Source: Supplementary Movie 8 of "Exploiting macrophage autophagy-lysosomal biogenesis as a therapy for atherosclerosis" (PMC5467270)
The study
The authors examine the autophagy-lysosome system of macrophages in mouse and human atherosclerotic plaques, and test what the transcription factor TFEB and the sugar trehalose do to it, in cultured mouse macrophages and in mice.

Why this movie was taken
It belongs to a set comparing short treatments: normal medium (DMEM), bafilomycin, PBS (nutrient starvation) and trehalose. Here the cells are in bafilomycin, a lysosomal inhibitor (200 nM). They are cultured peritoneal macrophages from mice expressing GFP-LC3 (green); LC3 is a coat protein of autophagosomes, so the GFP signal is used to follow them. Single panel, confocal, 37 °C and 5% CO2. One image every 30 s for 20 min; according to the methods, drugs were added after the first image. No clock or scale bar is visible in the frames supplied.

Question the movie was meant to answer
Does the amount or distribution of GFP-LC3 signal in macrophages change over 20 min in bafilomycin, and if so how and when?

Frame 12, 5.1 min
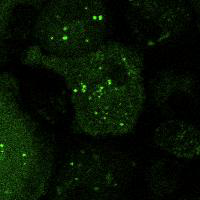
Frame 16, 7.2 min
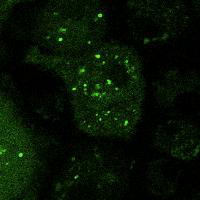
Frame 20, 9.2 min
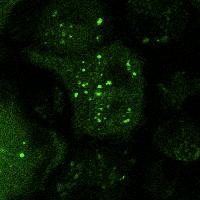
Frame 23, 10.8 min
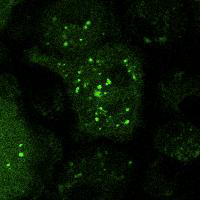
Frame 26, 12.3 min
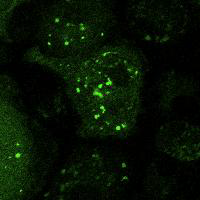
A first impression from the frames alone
GFP-LC3 puncta rise in steps after a delay while the diffuse pool stays level. Seen: puncta show no clear net gain through about 5 min, rise by 7.2 min, dip near 16 min, then rise quickly by 17.9 min to well over twice the starting count. My notes recorded level haze and no brightening of the typical punctum. Established: blocked lysosomal clearance should make LC3 structures accumulate. Inference: steady formation with clearance blocked would predict a fairly smooth climb. The steps and the dip suggest bursts of formation, delivery of vesicles into this section, or batches of vesicles becoming visible. The diffuse pool may be too large for its depletion to show.

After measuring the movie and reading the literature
Autophagy dots build up in blocked macrophages
With lysosomes blocked by bafilomycin, LC3 dots in one central macrophage more than double over 20 minutes while the background haze stays level; their number fits a steady climb about as well as steps, their brightness rises unevenly, and the reported dip is in brightness, not in number.

The tests that would decide the first reader's main question cannot be run: there are no z-stacks, no lysosomal pH and no vehicle control in the same cells. What follows concerns one optical section.

Bafilomycin stops lysosomes clearing LC3-coated structures, so they should accumulate. In the central macrophage they do: mean counts rise from 25.8 to 54.2, or 15.8 to 38.8 at a stricter threshold, while haze stays at 30-32 grey levels. All seven bafilomycin cells measured in three movies gain dots, one only slightly, as do both PBS-starved cells. The controls are mixed: one DMEM movie is flat, but the other rises from 3.2 to 8.4 dots. My movies alone therefore do not prove drug dependence; the paper's averages of at least ten cells, with DMEM flat, support it.

The detailed kinetics hold less well. Number is already climbing in the first five minutes, and a straight line fits as well as or better than three steps. There is no dip in number near 16 minutes: 32.2, 32.8 and 36.0 before, during and after. The summed brightness does dip, because bright dots dim. Bright dots had earlier brightened, contrary to the reader's notes.

Some evidence does favour unevenness. Between 5 and 6.7 minutes dot signal nearly doubles. Against a smooth simulated curve, counts are unusually step-like in 2 of 9 treated cells and intensity in 5 of 9, without correction for multiple tests. The second cell with step-like counts breaks at similar times to the central one; others do not.

My preferred reading, an inference, is that dots cluster, grow and pass through the slice as the cell changes shape: residual signal follows cell footprint moderately (r = 0.51). But the upper neighbour moves oppositely (r = -0.66) and edge sharpness changes, so a local focus shift is possible. Bursts of formation remain open at about one in five.

Section fluorescence rises about a third with flat haze. GFP dequenching in neutralised lysosomes may contribute, but starved cells do much the same, so it is not required.

The source paper plots this experiment: Fig. 7d and Supplementary Fig. 7f show a slow start and a smooth rise to about six-fold, Fig. 2f repeats it, and montages in Supplementary Figs 2 and 7 show the fields. It plots no single-cell traces. The nearest other paper opened measures single-cell autophagosome flux with bafilomycin over hours.

Verdict: expected accumulation, already published; stepped formation not established.

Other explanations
1) Bursts of autophagosome formation. For: abrupt gain near 5-6 min; step-like counts in 2 of 9 cells, the second (Movie 3 left) breaking at similar times (6.1, 13.8, 17.8 vs 5.6, 12.2, 17.8 min); intensity uneven in 5 of 9. Against: 7 of 9 counts do not exceed the smooth null, no dip in number, other cells break at other times, small integer counts favour apparent steps. About 0.2. 2) Dequenching of GFP in neutralised lysosomes. For: section total rises about a third with flat haze, bright dots brighten. Against: PBS, which should not dequench GFP, raises frame mean about 25% with flat haze; Movie 3 shows no total rise. Contributory 0.2; cause of the unevenness 0.05. 3) Focus, lamp or display artefact. For: edge sharpness change and the anticorrelated neighbour. Against: haze and dim-area minimum flat, frame mean within about 10%. About 0.1 for the unevenness, below 0.05 for the rise. 4) Handling or illumination alone. For: DMEM Movie 1 rises. Against: DMEM Movie 7 flat; paper's Fig. 7d DMEM flat, though Fig. 2e control drifts to about 1.6-fold. Partial contribution possible, main cause about 0.06. 5) LC3 on single membranes: bafilomycin reported to block the STING-induced form (abstract). About 0.02.

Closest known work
PMC5467270 (source, opened): same assay, apparently same field, same net rise and lag as averages. Nearest other paper opened (passages): PMC6116198, single-cell live imaging of autophagosome pool size with saturating bafilomycin to measure flux; same principle, but fibroblasts and hours, no steps in passages read. PMC4172826 (passages opened): modelling plus single-cell measurements with bafilomycin in MCF7 at 3 h, not 30 s. Abstracts only, not opened: PMC7716379, PMC9082624 (LC3 on single membranes), PMC4207750 (pH sensitivity of GFP-tagged LC3). Left as new: only a description of one cell's uneven intensity and level haze at 30 s; no mechanism. Searches found no stepwise accumulation, which is weak evidence of absence.

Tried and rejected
A true dip in dot number (rejected). Whole-field illumination change (no shared positive fluctuation). Missed spots as the reason for the flat start or dip (injection test). Line, hinge, cubic and step models, with a smooth-cubic autocorrelated null in nine treated cells and two DMEM fields. Correction to my first draft: I had written that three steps rarely beat a cubic; for counts they have better BIC in 5 of 8 other cells, though only 1 of those 8 exceeds simulated smooth data. Limits: fixed boxes for all but the central cell; null assumes constant noise; puncta not tracked at 30 s; Movies 5, 6, 10 not opened.

